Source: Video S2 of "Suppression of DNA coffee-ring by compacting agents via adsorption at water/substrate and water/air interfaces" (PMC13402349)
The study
The authors mix DNA with positively charged agents, poly-L-lysine or the tetraamine spermine (SPM), look at individual DNA molecules in solution, and compare this with the patterns left when drops of the same mixtures dry on glass.

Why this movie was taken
It is the solution-phase observation for spermine; no drop drying is studied here. Purified λ-phage DNA (48.5 kbp, 25 µg/mL) is stained with the fluorescent DNA dye YOYO-1 (0.13 µM) in deionized water, without cells. Grey/white signal is stained DNA. Fluorescence microscopy of 10 µL drops on a glass cover slide; the methods give a 100× oil objective for such bulk observation. A title card comes first, then real-time footage at increasing spermine concentrations, with [SPM] printed at the left (last frame: 100 µM). No clock is visible in the frames seen. The last frame has a 50 µm scale bar; whether other sections use the same scale is unsure.

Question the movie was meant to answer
How do the appearance, size and motion of the DNA in solution depend on spermine concentration, if at all?

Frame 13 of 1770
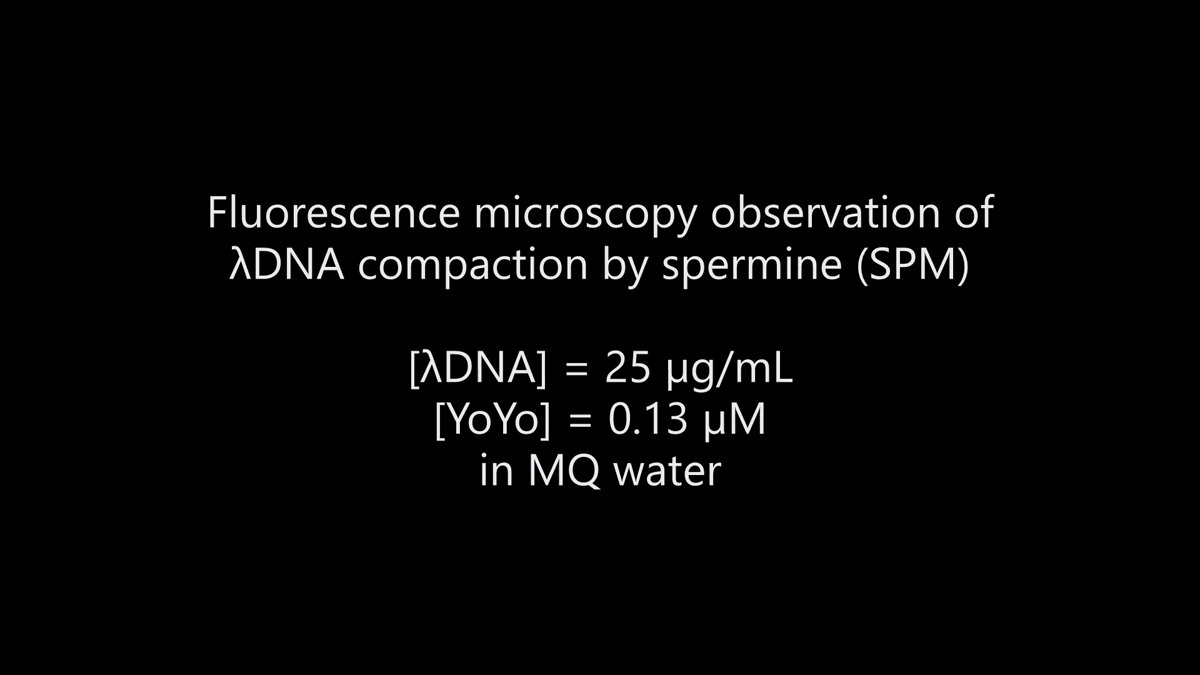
The system is purified λ-phage DNA in water, with no cells or proteins, so only the polymer, its counterions, the dye and any added spermine can act. Each 48.5 kbp duplex is about 16 µm long if stretched, but thermal motion normally folds it into a loose, fluctuating coil. In deionized water few ions screen the phosphates, so the backbone repels itself and the coil should be especially swollen. At 25 µg/mL there is roughly one molecule per 2 µm³, so neighbouring coils probably crowd or overlap. YOYO-1, at about one dye per 300 bp, reports where the DNA is and should perturb it little.

Spermine carries up to four positive charges. In other work, it displaces monovalent counterions, neutralizes most of the phosphate charge and lets DNA segments attract each other, so that a chain collapses into a dense particle or several chains aggregate. The DNA here carries about 76 µM phosphate, which about 19 µM spermine would match in charge. The experiment asks whether DNA size, brightness and motion change as spermine rises.

No DNA is visible yet: this frame is a title card giving the mixture. Its word "compaction" is the authors' description, so the DNA's starting state is still unseen.

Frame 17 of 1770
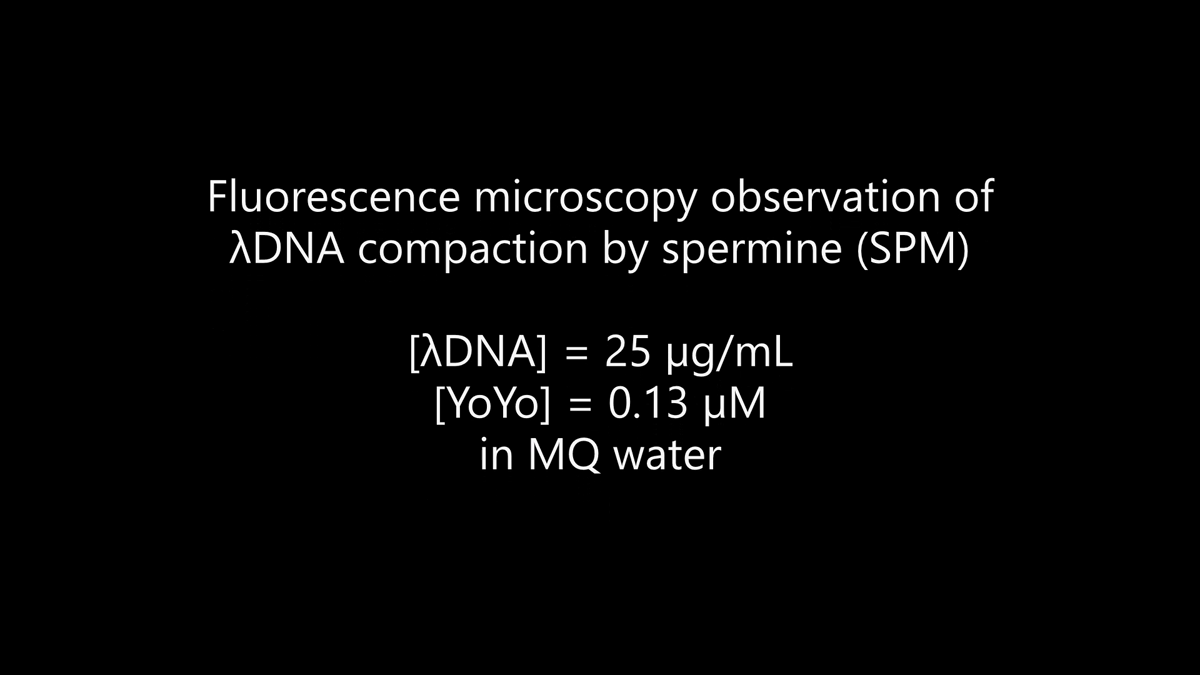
The DNA is still out of view: the title card, listing the same mixture, is still moving into place, so nothing has been learned yet about the coils or their response to spermine. The starting state, swollen and crowded coils, remains an expectation to test against the first footage.

The later sections, labelled by spermine concentration, are probably separate mixtures. If so, differences between them will report how DNA depends on dose, while movement within each section will report thermal motion and drift at that dose, not the course of a collapse.

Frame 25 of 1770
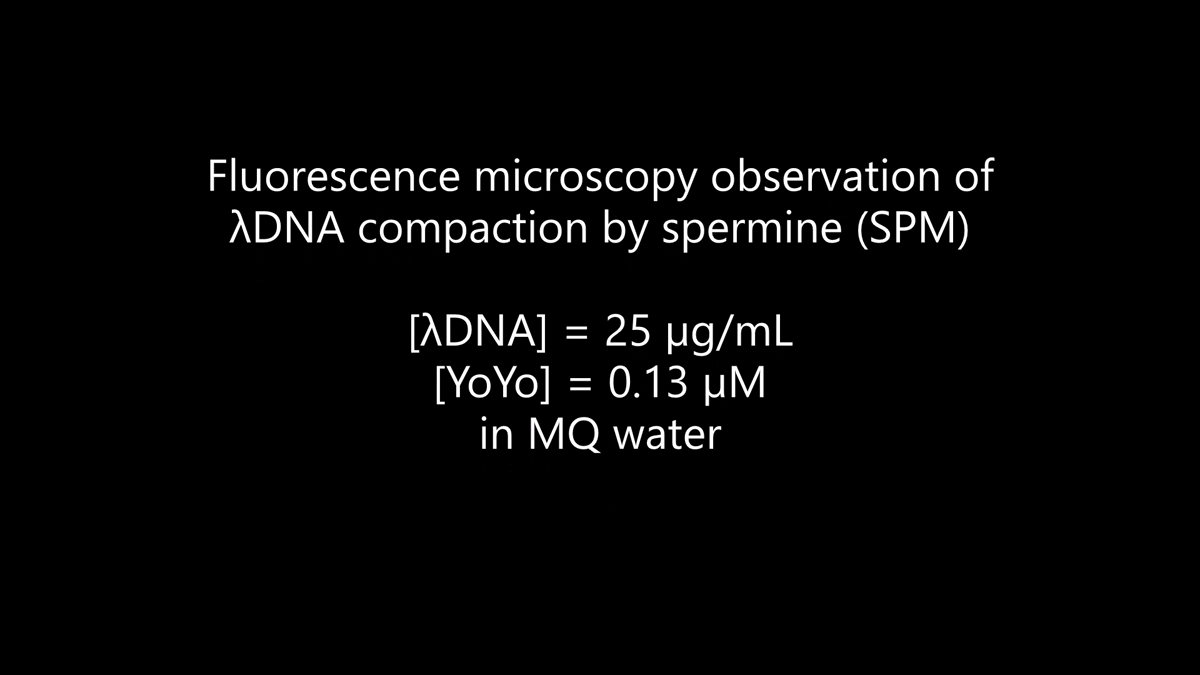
The DNA has still not been shown: the title card is only settling into position, so this interval says nothing about the coils, their motion or their response to spermine.

The recipe does matter for reading the later sections, because plain water supplies almost no salt to compete with spermine for the phosphates. In other work, monovalent salt raises the spermine concentration needed to condense DNA, so here the change, if there is one, probably begins at a fairly low dose, set largely by the amount of DNA phosphate. The first labelled footage will have to test this.

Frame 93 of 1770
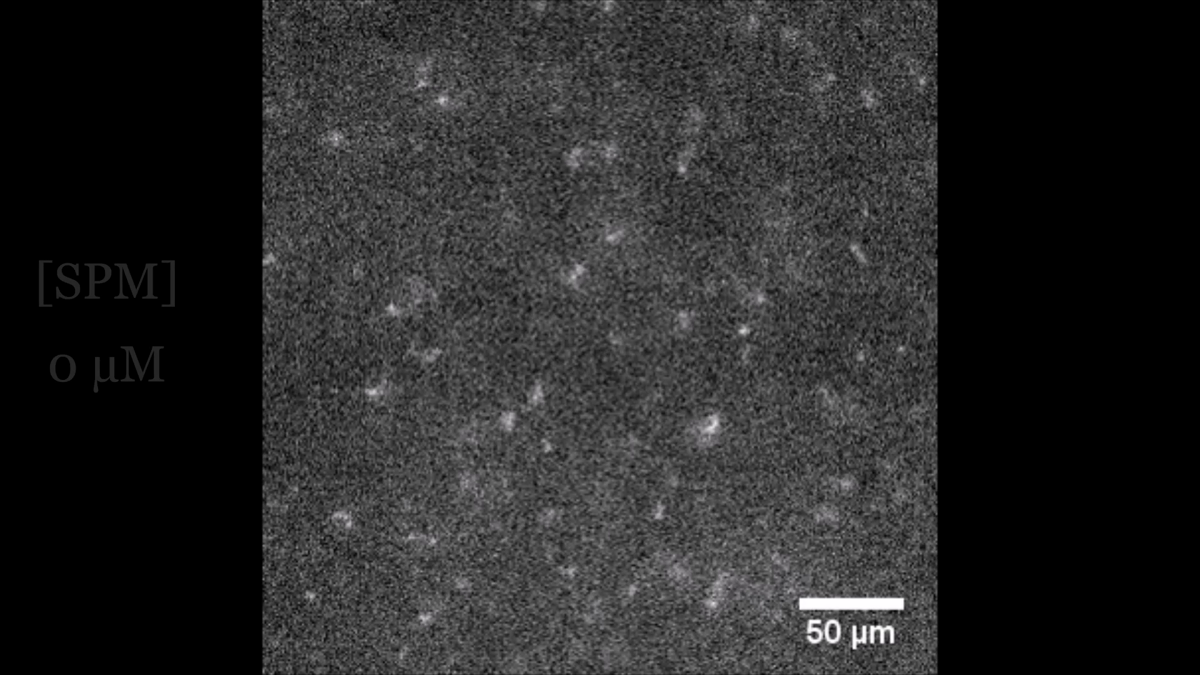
The DNA comes into view without spermine, and its stained pieces look like loose, irregular coils, as expected when bare phosphates repel each other and thermal motion bends the chain. The patches are dim and uneven, some elongated, bent or carrying a brighter knot, while others are blurred, probably because they lie out of focus. Nothing here indicates uniform condensation. One frame cannot show how the coils fluctuate or drift.

The crowding predicted earlier is not evident: only some dozens of patches stand apart, whereas the stated concentration should put thousands of molecules in the focal layer. Most DNA may therefore merge into the diffuse background, with the patches being more heavily stained molecules or small clusters; the concentration actually imaged could also be lower. Many patches measure roughly 7–15 µm by the scale bar, large for single λ-DNA coils, so clustering, blur or a wrong scale is possible, and changes relative to this baseline are safer than absolute sizes.

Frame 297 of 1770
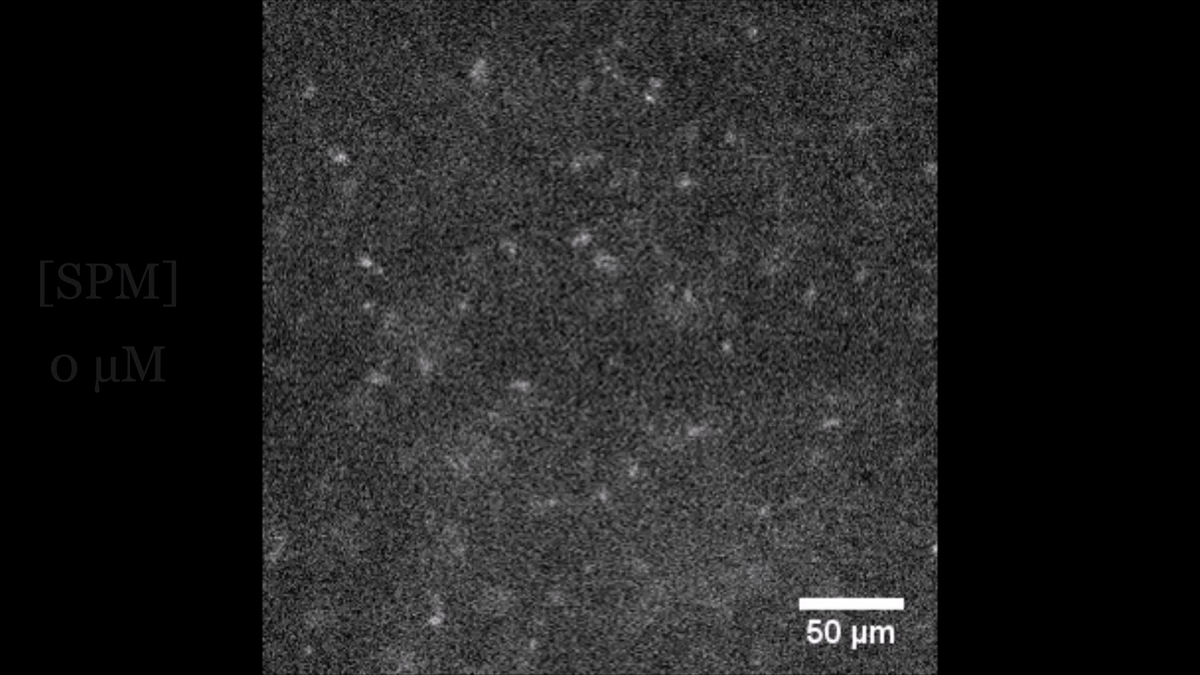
Without spermine, the DNA keeps changing shape while its centre of mass moves little, which is how a flexible, uncondensed coil behaves. The brightest cluster, right of centre, can probably be followed throughout: compact and hooked at first, it spreads, draws out sideways and ends faint and elongated, staying within a few micrometres by the scale bar. A patch near the left edge also stays nearly in place, widening and then tightening again. These changes reverse, so they are not condensation. Thermal kicks probably rearrange chain segments faster than they carry the whole coil through water, and crowding may slow that transport further.

Neighbouring patches show little shared drift, so flow is weak. Others fade or appear, most simply by crossing the focal plane; the slight overall dimming may be bleaching. This motion supports the earlier loose-coil reading and supplies the baseline: if spermine condenses DNA, these shape fluctuations should diminish.

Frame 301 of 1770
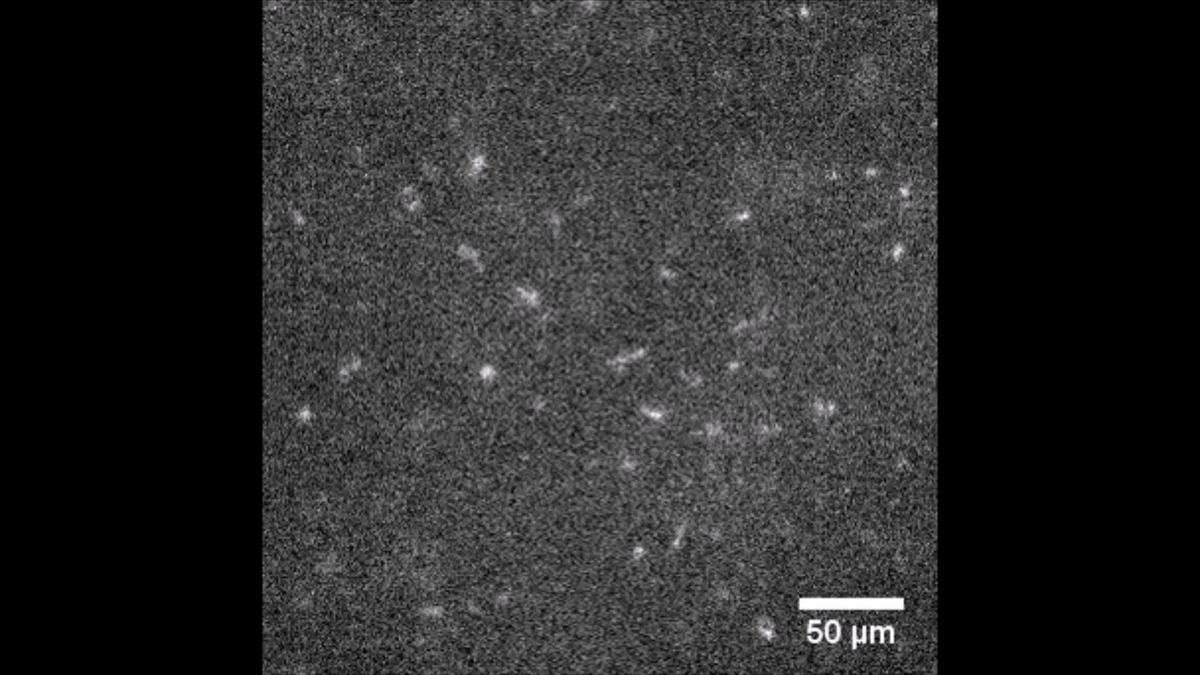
The DNA did not rearrange in these four frames. Every patch is replaced at once while the 0 µM label, already fading, disappears, so this is a cut to another recording, most likely the next mixture. Its spermine dose is not yet shown.

The DNA here is still mostly uncondensed: patches are elongated, bent or hollow, and a few compact bright spots lie among them. Such spots also appeared without spermine, where a coil can look compact briefly or when seen end-on, so they do not yet show collapse. If spermine is present, it has probably not neutralized enough phosphate to condense most chains. The patches look somewhat sharper and brighter than before, which may reflect better focus or less bleaching.

One near-straight piece close to the centre measures about 19 µm by the scale bar, longer than a fully stretched bare λ duplex. This strengthens the doubt about the scale, though joined molecules or blur could also explain it.

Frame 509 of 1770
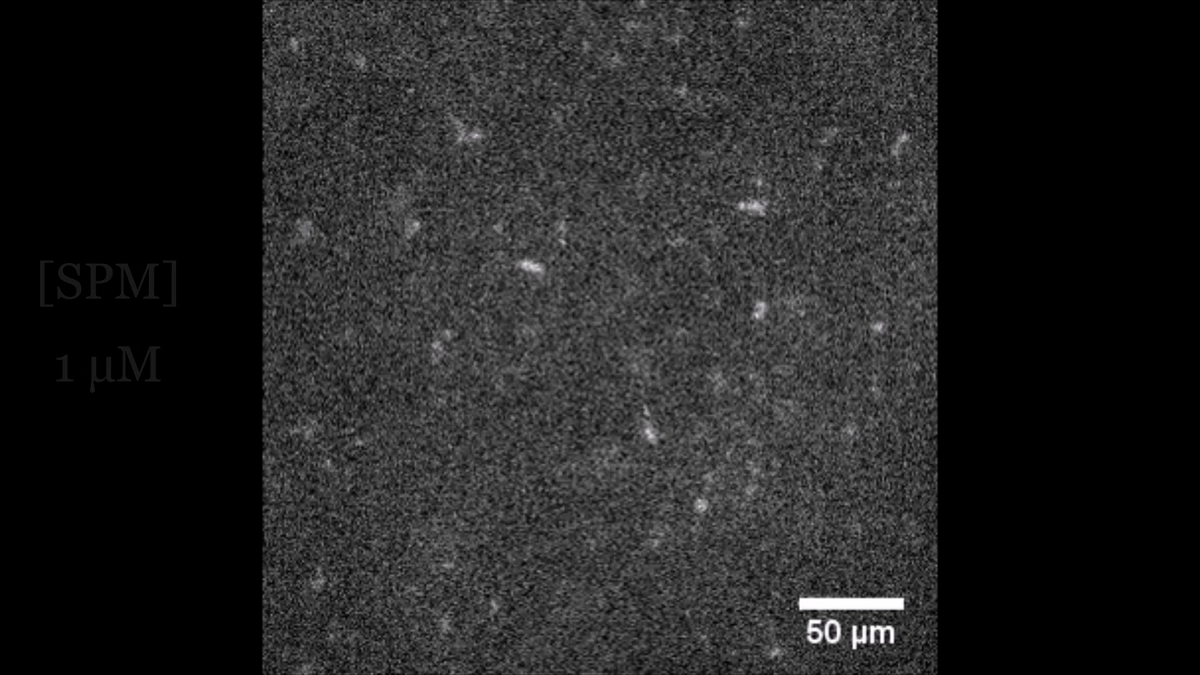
At 1 µM spermine, the DNA still behaves as loose, fluctuating coils. One cluster just below and right of centre can probably be followed throughout: it shifts about 10 µm or less by the scale bar, yet it dims, tightens, spreads into several lobes, tightens again and ends as a bright knot with a thin tail. The near-straight piece seen at frame 301 appears to shorten into a compact spot early on, so its extension was probably transient. Another patch, near the upper right, drifts about 20 µm while changing outline, so transport is not equally slow everywhere.

The label resolves the dose left open at the cut, and the charge balance fits. Even if all the spermine bound, it would supply about 4 µM charge against 76 µM phosphate, leaving the backbone strongly repulsive. Compact states here reopen or vanish, perhaps out of focus, rather than accumulate. The general dimming probably reflects bleaching.

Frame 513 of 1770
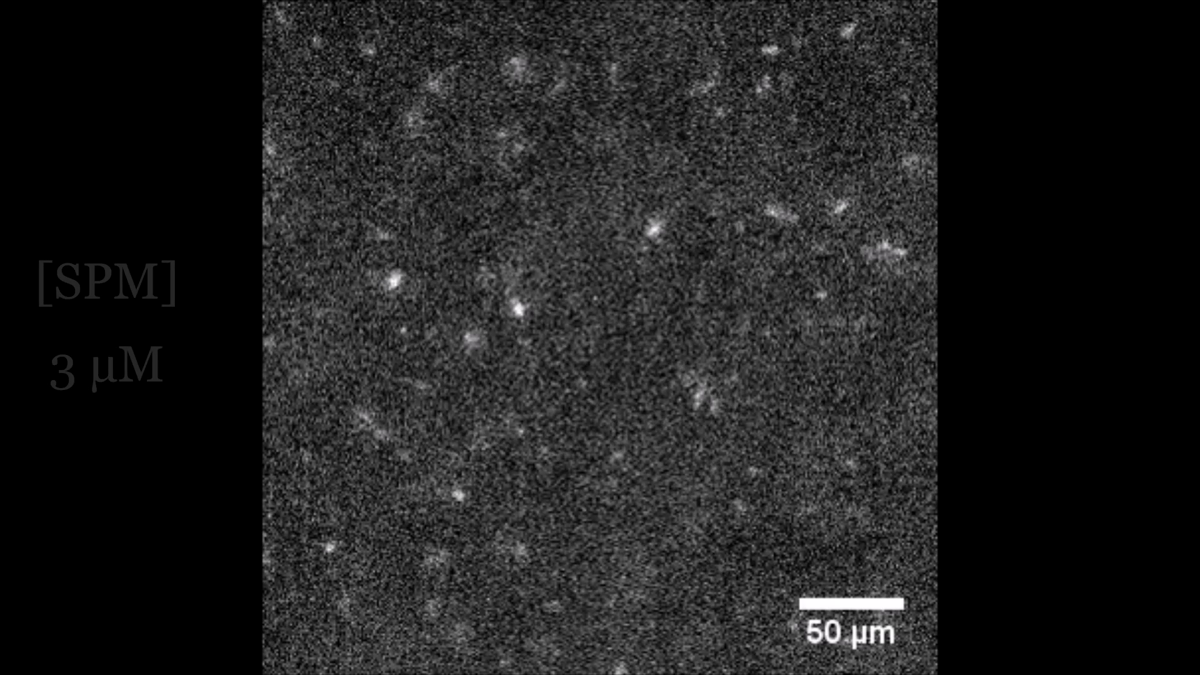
At 3 µM spermine, the DNA still includes loose, flexible coils or clusters, so this dose has not condensed all of it. The patches were replaced together by a cut to a new mixture, so the difference from frame 509 is not a response of the same molecules. In the few frames since the cut, a many-lobed cluster right of and just below centre rearranges its lobes while its centre barely moves, and a patch left of centre tightens into a bright knot. Such quick internal motion fits thermal bending of uncondensed chains.

Several compact bright spots lie among the dim, spread patches, but similar spots reopened or vanished at 1 µM, so whether these persist must be followed. Fully bound, 3 µM spermine could offset only about 12 of the 76 µM phosphate charges; in other work, DNA collapse needs roughly 90% neutralization. The stronger contrast after the cut fits fresh, less bleached dye, and better focus may contribute.

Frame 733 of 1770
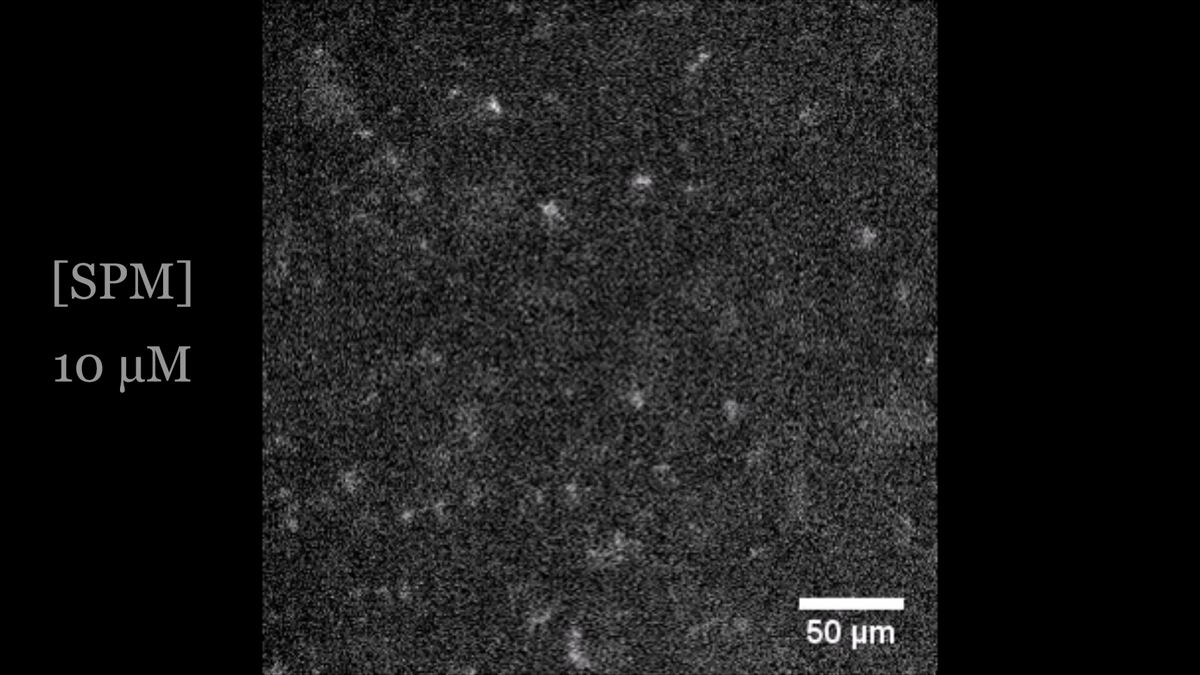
At 3 µM spermine, the DNA keeps behaving as loose, flexible coils: the compact knots seen at frame 513 do not persist. The knot left of centre opens into a diffuse patch, and the one near the middle probably spreads into lobes and a hooked thread before tightening again, though its identity is less certain as it drifts. The many-lobed cluster right of centre stays nearly in place while it fades, regroups and narrows to a short rod. Such reversible tightening points to thermal bending or rotation, rather than condensation; the gradual dimming is probably bleaching.

A cut then brings in the 10 µM mixture, so these are different molecules. Compact spots lie among hazy patches and extended pieces, including a bent one near the lower edge, so at least some DNA remains uncondensed. If fully bound, this spermine would offset about 40 of the 76 µM phosphate charges, probably still too few for general collapse. Whether the spots fluctuate cannot yet be judged.

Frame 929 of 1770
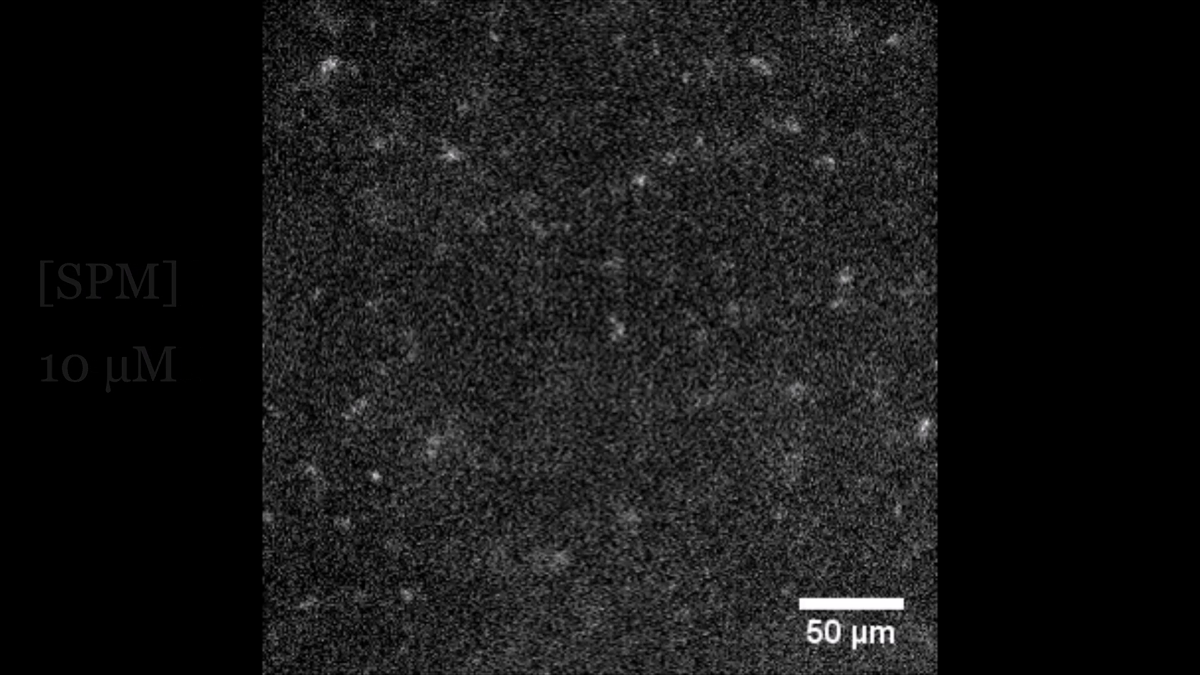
At 10 µM spermine, the DNA still behaves mostly as flexible, uncondensed coils, which answers the question left at frame 733: at least some compact spots do fluctuate. One patch just above and right of the middle stays within about 10 µm by the scale bar, yet it turns from upright to a tilted rod, rounds up into a spot, spreads flat again, dims and ends as a small spot. Below the middle, a compact bright spot broadens and ends as a faint, spread patch, which a stably collapsed particle should not do, although defocus could contribute.

The hazy patch near the upper left tightens and brightens. It stays fairly bright but keeps changing outline, so it may have come into focus or be weakly held together by spermine. The estimated 40 of 76 phosphate charges offset should still leave substantial repulsion, and distinct pieces are about as long as without spermine, so no gradual shrinkage shows. The 10 µM label is fading, but several patches carry over, so the next mixture has not appeared.

